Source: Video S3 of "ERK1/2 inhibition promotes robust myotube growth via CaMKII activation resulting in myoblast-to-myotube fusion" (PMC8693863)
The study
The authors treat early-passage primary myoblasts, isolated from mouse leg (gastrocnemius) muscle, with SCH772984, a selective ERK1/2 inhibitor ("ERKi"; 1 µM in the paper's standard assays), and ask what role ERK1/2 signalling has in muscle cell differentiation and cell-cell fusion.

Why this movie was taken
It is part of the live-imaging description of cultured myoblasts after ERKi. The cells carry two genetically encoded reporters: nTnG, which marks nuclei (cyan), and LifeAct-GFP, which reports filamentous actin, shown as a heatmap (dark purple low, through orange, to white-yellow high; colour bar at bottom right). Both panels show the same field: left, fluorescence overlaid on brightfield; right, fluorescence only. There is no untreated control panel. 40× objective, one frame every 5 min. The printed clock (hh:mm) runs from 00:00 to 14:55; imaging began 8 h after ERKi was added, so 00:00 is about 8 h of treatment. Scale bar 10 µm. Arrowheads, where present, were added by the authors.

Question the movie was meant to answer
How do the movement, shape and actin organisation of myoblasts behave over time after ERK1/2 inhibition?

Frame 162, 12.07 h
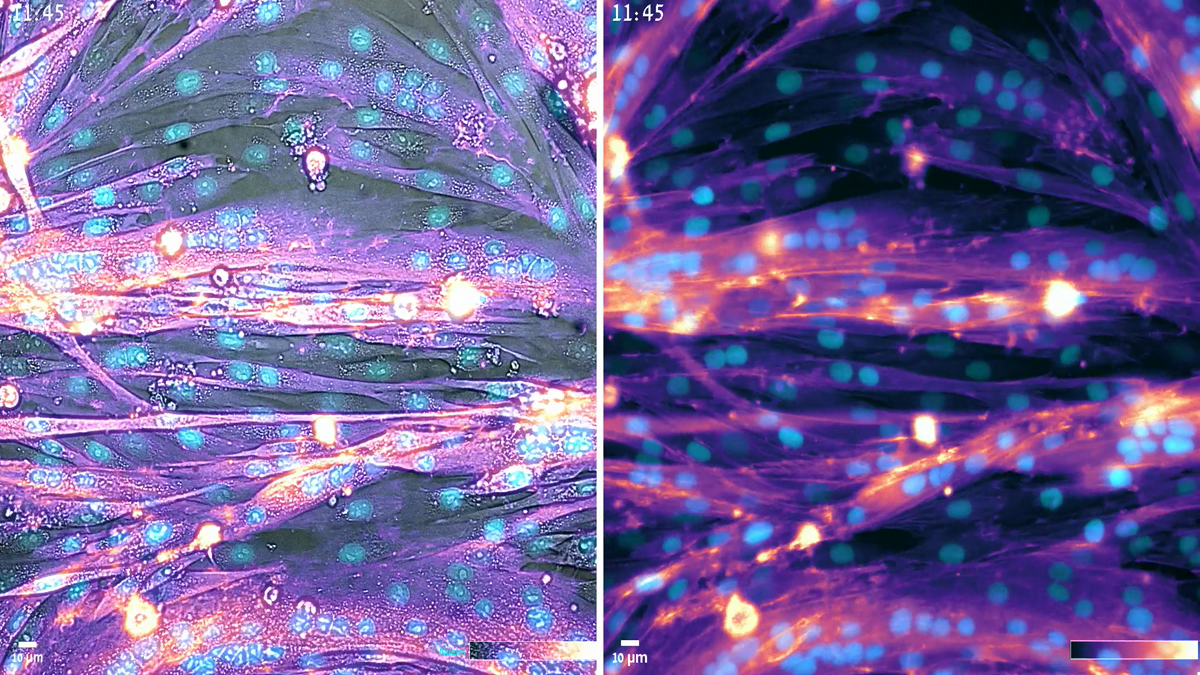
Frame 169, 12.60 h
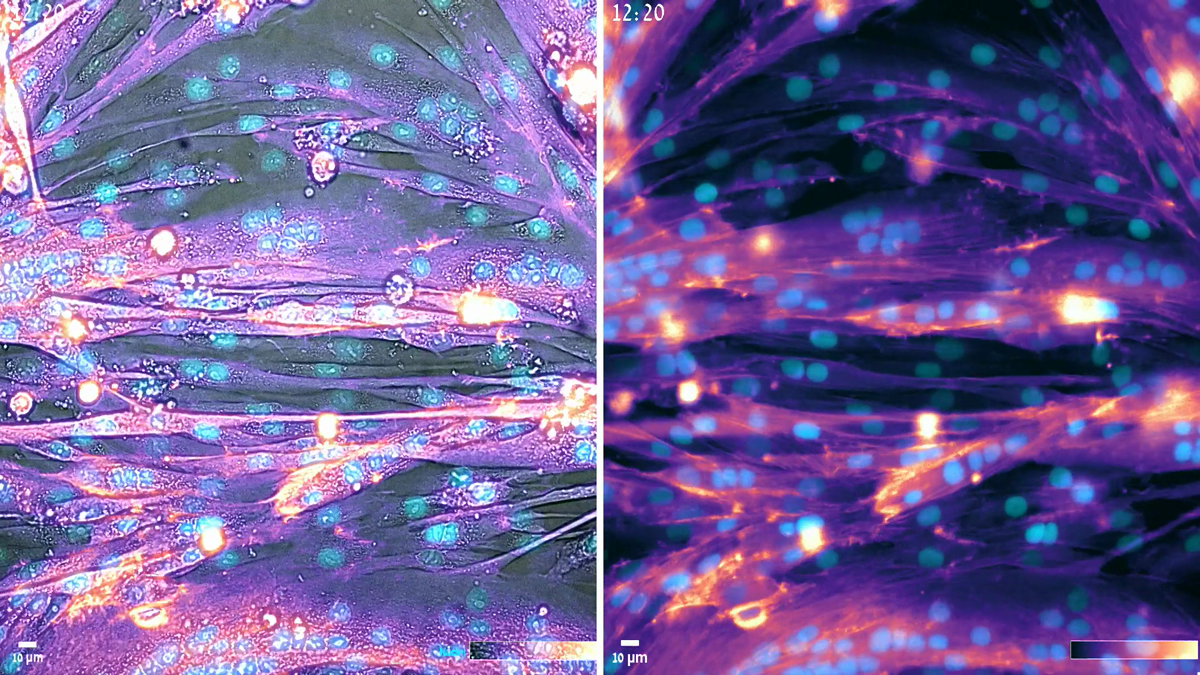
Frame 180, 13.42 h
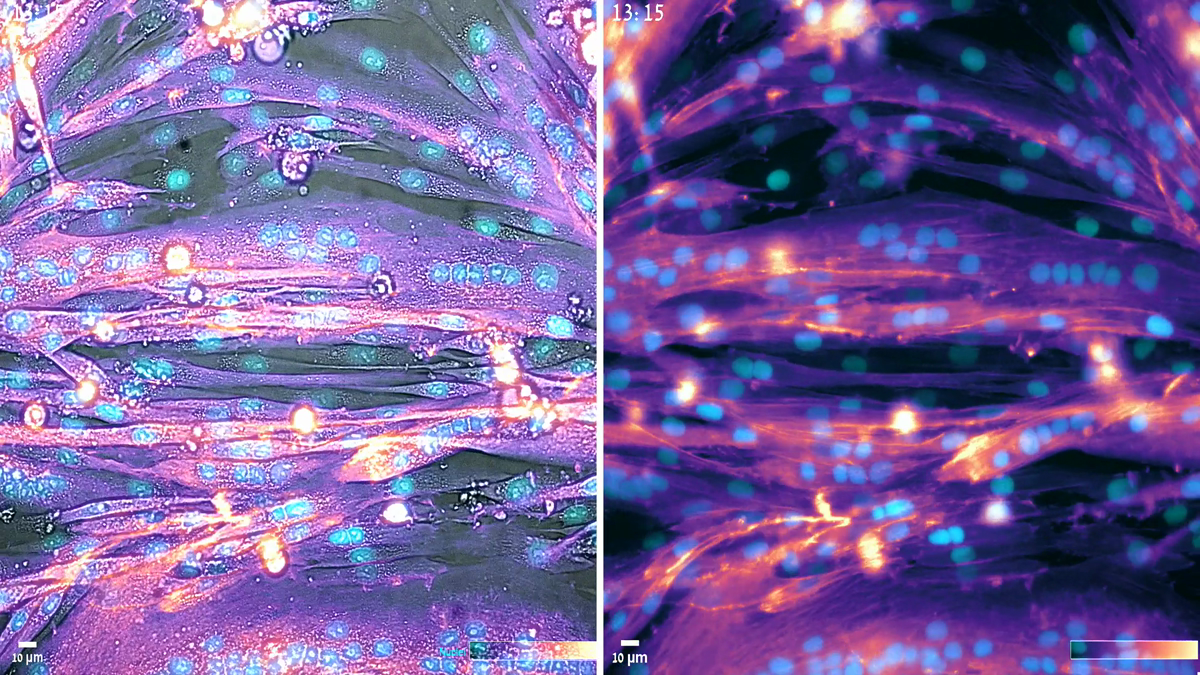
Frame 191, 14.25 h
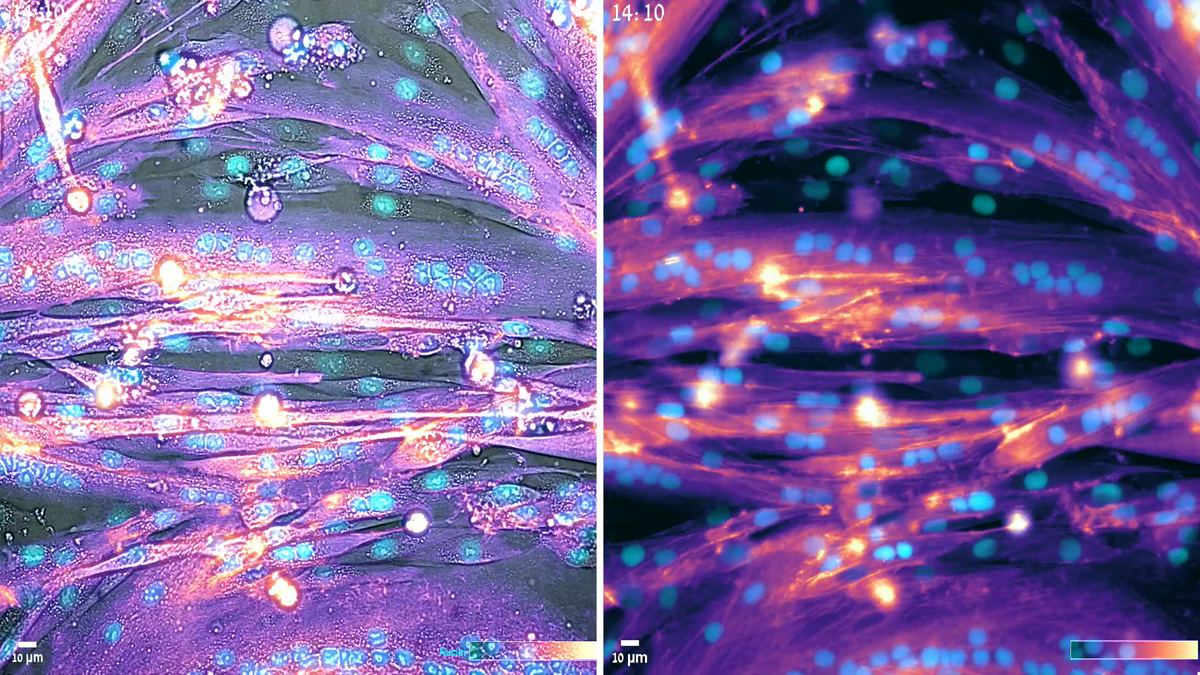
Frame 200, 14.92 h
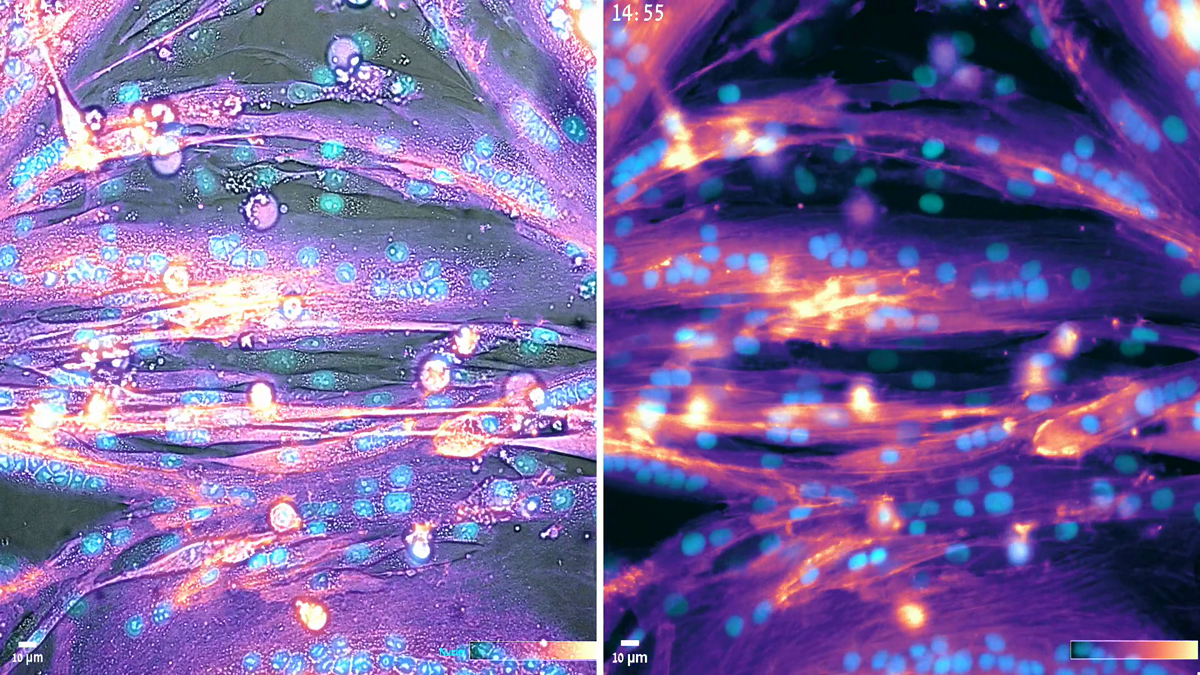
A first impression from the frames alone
A low-LifeAct multinucleated cell gains LifeAct as its nuclear rosette stretches into a packed file. Seen: at 12:00-12:30 the rosette lies in weakly labelled cytoplasm. By 13:00-13:25 the nuclei form a crowded oblique double row along the arch, with LifeAct clearly stronger beside them, and this persists to the end. LifeAct gain and nuclear linearisation happen in the same 30-60 min. Inference: the cell could have fused with a LifeAct-richer neighbour, so label entered by content mixing; or it narrowed and thickened, or assembled its own cables. It is a second candidate for content mixing, separate from the 06:45 one.

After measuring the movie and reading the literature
One young muscle cell brightens as nuclei line up
In one young muscle cell the actin label about doubled, first as a cable along one edge, while its cluster of nuclei stretched into a row and new nuclei seemed to join, but other nuclear groups we measured did not brighten this way and the source of the label is untested.

What could not be tested comes first. There is no volume marker, membrane marker or second cell colour, and the whole-cell LifeAct total could not be measured, so the cause of the brightening is open. The pairing of brightening with nuclear linearisation is seen in one cell, and the checks made elsewhere went against a general link.

In that one arched multinucleated cell the observation holds. In a window moving with its nuclei the LifeAct proxy is flat to about 12:15, slightly higher by 12:45-13:15, and about double by 13:55. Signal summed across the arch also about doubles, with nuclei masked or not. The panel median and the darkest background hardly change, and two single cells nearby stay dim until about 13:35; both then rise, so some of the late gain may be shared.

The gain starts as a thin cable on the concave edge at frames 168-171 and is seen further right by 176-180, with diffuse signal later. The five rosette nuclei elongate between 172 and 176, aspect ratio 1.75 to 2.96, having been 2.2 at frame 164. Three nuclei seem to join the group. They look like fusions, but overlap cannot be ruled out. One entrant, at 182-184, comes from a spindle dim in both labels, next to a cable that was already bright, so it is an unlikely source. The other two do not exclude content mixing. No dimming donor was seen, but donors were not measured.

The same measurement elsewhere does not repeat the gain. In Video S6 a rosette that I had first read as a repeat packs into rows, but its ring actin falls from 72.7 to 55.4. In this movie 0 of 3 other nuclear groups show a doubling, although two of them are weak comparators.

Actin build-up at the edge of a growing, compacting myotube is my best guess, at about even odds; content mixing or a thin bright cell on the edge remain possible. The source paper reports growth by fusion and actin-rich protrusions. In the text passages, Figures 2 and 4, Supplemental Figures 1 and 2 and the supplement text that I read, nothing follows LifeAct or nuclear arrangement in one myotube. A later paper with the same mice reports field-level actin rising with differentiation. What is left as new is a single, modest example. Two-colour cells with a cytosolic volume marker would decide.

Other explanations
1. Content mixing from a LifeAct-richer neighbour, about 20%. For: brightening starts on the left near a spindle nucleus that later seems to join. Against: first signal is a filamentous cable; no bright donor was seen to dim, by eye only, donors not measured; 1 of 3 entrants is dim. Not excluded.
2. A separate LifeAct-rich thin cell along the arch edge, about 20%. For: a narrow strand, and spindles lie on the lower edge around frames 190-200, which may explain part of the late gain. Against: by 184-188 signal is diffuse round the nuclei. Not excluded for the cable.
3. Narrowing alone with conserved label: disfavoured as sole cause by the integrals, though whole-cell total and length are unknown.
4. Display scaling, focus or splice, under 5%: smooth frame differences, background and most controls flat to 184.

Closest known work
Nearest opened: PMC8693863 (source). Same: culture, reporters, myotube growth by secondary fusion, actin protrusions. Differs: no LifeAct time course in one myotube, no nuclear rearrangement.
PMC10912675 (opened by passages). Same: reporter mice, ERKi, whole-field actin rising with differentiation, attributed most likely to muscle actin isoforms; 68 nuclei backtracked to fusion. Differs: field-level actin, no edge cable.
PMC9040890 (abstract opening only): linear nuclear chains in regenerating mouse fibres, over days.
PMC4256407 (abstract opening only): F-actin at fusion in Drosophila.
Left as new: one example of a cable-first gain in one cell.

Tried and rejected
Repeat in Video S6: looked positive by eye, came out against on measurement; rejected. General link of linearisation and LifeAct: right-hand group ring 0.28 to 0.23 (frames 180-200), upper-band right group 0.21 to 0.27 with a file already at 156, upper-band left group 0.21 to 0.26 by 169 then flat while its nuclei spread. These rings include neighbours, and the right-hand and upper-band right groups did not clearly pass from rosette to file, so they are weak comparators. Display gain: rejected. Nuclear mask aspect ratio: neighbours enter the mask, so five positions were used. Fixed-column kymographs mix drift with gain. Scale-bar reading failed, so no micrometres.

